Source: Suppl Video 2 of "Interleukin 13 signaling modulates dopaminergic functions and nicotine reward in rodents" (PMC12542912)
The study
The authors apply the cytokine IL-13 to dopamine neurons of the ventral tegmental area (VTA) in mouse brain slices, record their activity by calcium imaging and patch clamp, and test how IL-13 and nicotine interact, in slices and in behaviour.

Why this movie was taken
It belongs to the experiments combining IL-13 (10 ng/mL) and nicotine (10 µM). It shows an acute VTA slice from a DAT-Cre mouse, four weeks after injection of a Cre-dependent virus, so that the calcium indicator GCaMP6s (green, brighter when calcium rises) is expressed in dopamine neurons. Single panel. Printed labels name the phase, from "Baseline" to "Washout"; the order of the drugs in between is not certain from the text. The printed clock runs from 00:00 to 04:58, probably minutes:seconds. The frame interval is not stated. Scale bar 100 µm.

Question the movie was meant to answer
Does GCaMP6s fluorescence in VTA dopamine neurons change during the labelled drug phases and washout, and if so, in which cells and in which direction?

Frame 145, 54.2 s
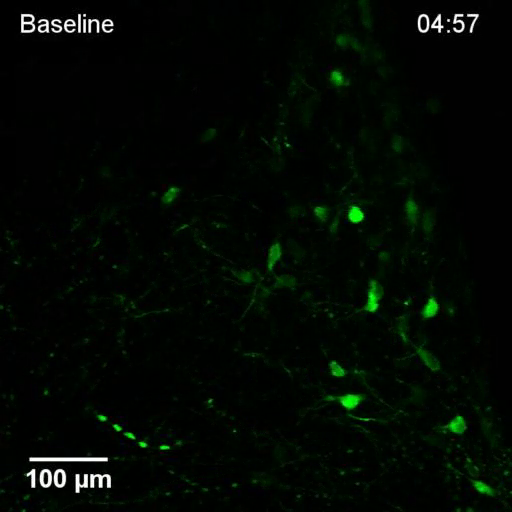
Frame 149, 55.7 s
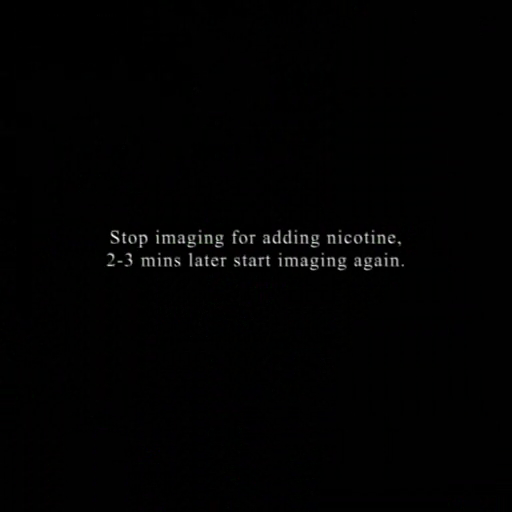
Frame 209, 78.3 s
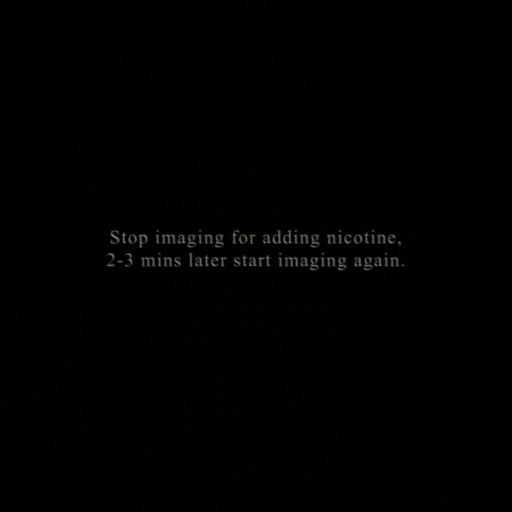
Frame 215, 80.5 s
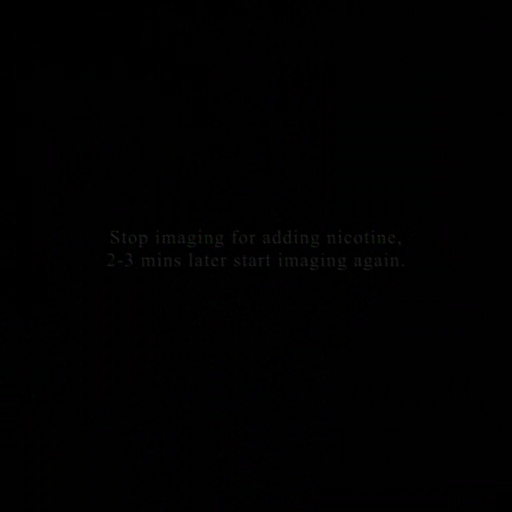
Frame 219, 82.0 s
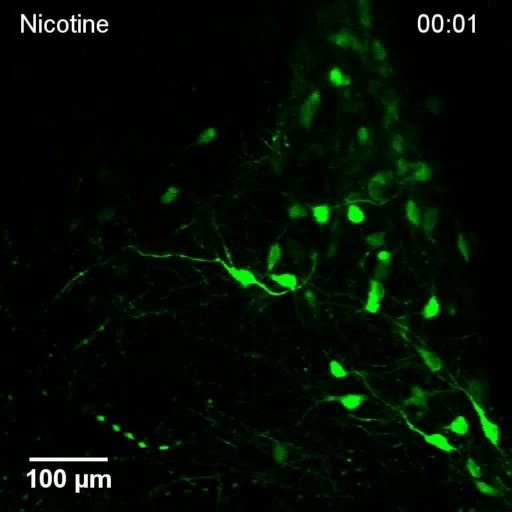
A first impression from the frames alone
One soma is high in nicotine, low throughout IL-13 and high again in washout, in a way the visible focus drift does not fully track. This cell is dim at baseline, intense through the whole nicotine recording, drops to about a third at the start of IL-13, stays low throughout that recording, and is bright again when washout imaging begins. The thin curved process beside it is an internal focus landmark: it fades during nicotine while the soma stays intense, so that amount of drift did not visibly dim the soma. The soma is therefore a better candidate for IL-13 suppression than cells that fade gradually. Saturation could have hidden a slow loss in nicotine, and both steps fall in unrecorded pauses, so the drug link is inference.

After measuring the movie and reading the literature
Cell's IL-13 dip: video labels contradict paper's figure
One dopamine neuron really is bright in the recording labelled nicotine, dim in the one labelled IL-13 and bright again in the one labelled washout, but the paper's own figure appears to show that "washout" view as nicotine plus IL-13, so the dip cannot be credited to IL-13.

The cause of this cell's dip cannot be tested here. That needs a focus stack, a calcium-insensitive marker, vehicle exchange or imaging through the pauses, and none exists. What follows concerns one cell in one slice.

The pattern is real. The left cell of the round pair is dim at baseline, clipped in nicotine, low throughout the recording labelled IL13, and bright at the start of washout, where it then fades by nearly half. Unsaturated rim pixels go from 130 to 41, stay at 35, and return to 119, and a steady bead chain rules out a display change. Both steps lie in unrecorded pauses.

The supporting argument is weaker than it looked. The cell seemed steady while the nearby process faded because its core was clipped; its surround fell 53 to 32 as the process fell 87 to 45. Across 32 time blocks the two move together, r=0.97. The process also vanishes in IL-13 and returns, so it is not an independent focus marker. The cell is not unique: 12 of 55 spots fall then rise, clustered in space, and none rises then falls. At the IL-13 pause 16 fall and 11 rise. At washout 32 brighten, so part of the return is general.

Focus alone is not a full answer. Local texture in IL-13 matches nicotine as well as nicotine's end matches its start, yet the cell differs more than twofold. This counts for a real calcium change, but texture is itself made of calcium signal.

The main obstacle lies in the paper. Supplementary Fig. 3C shows this field, and its "Nicotine + IL-13" panel looks like the movie's "Washout". All 8 discriminating features I compared by eye agree, including our cell outshining its neighbour Q. In the movie that is so in 70 of 70 sampled Washout frames and 0 of 70 IL13 frames. Which label is wrong, or whether the panel was chosen from another phase, I cannot tell. If the figure is right, the cell stayed bright in nicotine plus IL-13. The movie's last IL13 frame also shows a wrong clock, 14:57.

Timing is a second difficulty. In patch recordings IL-13 acts over 5-10 minutes and recovers partially after 20; this cell has switched fully by the first frame after stated 2-3 minute pauses.

The observation stands; its attribution to IL-13 is undecided. The nearest known result is the source paper's own population claim. What is new is the conflict between movie and figure, which raw file metadata could settle. Video 1 has no nicotine or washout phase and cannot test the pattern.

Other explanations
Main alternatives for T's dip; they can overlap.
1. Genuine reversible IL-13 suppression (movie labels right), about 0.15. For: 3-fold unsaturated drop and return; texture match; the paper's population and firing data. Against: Supp. Fig. 3C; only 16 of 55 spots fall and 11 rise at that pause; the patch effect develops over 5-10 min and partially recovers after 20 min, whereas T is fully low, then high, at the first frame after stated 2-3 min pauses.
2. Focus/tilt change alone, about 0.2. For: T's surround tracks the process; T's half-maximum footprint is small and up-left at baseline (79 px at 319.5,211.3) and IL-13 start (91 px at 319.7,211.9); spatial clustering. Against: by IL-13 end the footprint is larger and nearer nicotine's (128 px at 321.0,213.2) yet T is still dim; washout is no closer in texture to nicotine (0.83-0.88) than IL-13 is (0.87-0.90), yet T is bright; a plane across the field explains only 24-26% of step variance. Texture is itself GCaMP, so none is decisive.
3. Fading nicotine response or spontaneous state change at fluid exchange, about 0.3. For: cells fade on different schedules. Against: does not by itself explain T's return. Untested: needs vehicle exchange.
4. Saturation or display gain alone, <0.03 (rim pixels, beads).
5. Bleaching, <0.03 (T recovers).

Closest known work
Nearest: PMC12542912 (source; opened). Same: IL-13 blunts nicotine activation at population level, and IL-13 slows firing with partial washout. Different: no single-cell reversible case under nicotine. What is left as new is only the movie/figure conflict, which is about the record, not biology.
PMC4313096 (opened, passages): nicotine excites some and inhibits other VTA dopamine neurons, segregated mediolaterally, in vivo. Same: spatially grouped responses. Different: no IL-13, no slice imaging.
PMC7318612 (opened, passages): axial shifts of microns alter fluorescence and apparent activity; an independent anatomical channel is used to correct them. Same artefact class; synapses in awake mice, not somata in slices.
PMC12227735 (abstract only): nicotine activates NAc-projecting and inhibits amygdala-projecting VTA dopamine neurons.
PMC9839781 (abstract only): IL-13/IL-13Ra1 at synapses, increasing synaptic activity.

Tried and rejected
Saturation: rejected with unsaturated rim pixels. Gain change: rejected with bead chain. Lateral drift and repeated frames: rejected (the large baseline "shift" is a failed fit on the last sampled frame). Curved process as independent focus marker: rejected. Simple tilt: insufficient, 24-26% of variance. Texture-based focus matching: favours a non-focus component but is confounded by calcium. My own earlier statement that other cells do the exact opposite of T: withdrawn, 0 of 55 at 0.5 log2. Numerical registration of the figure panel: not possible.

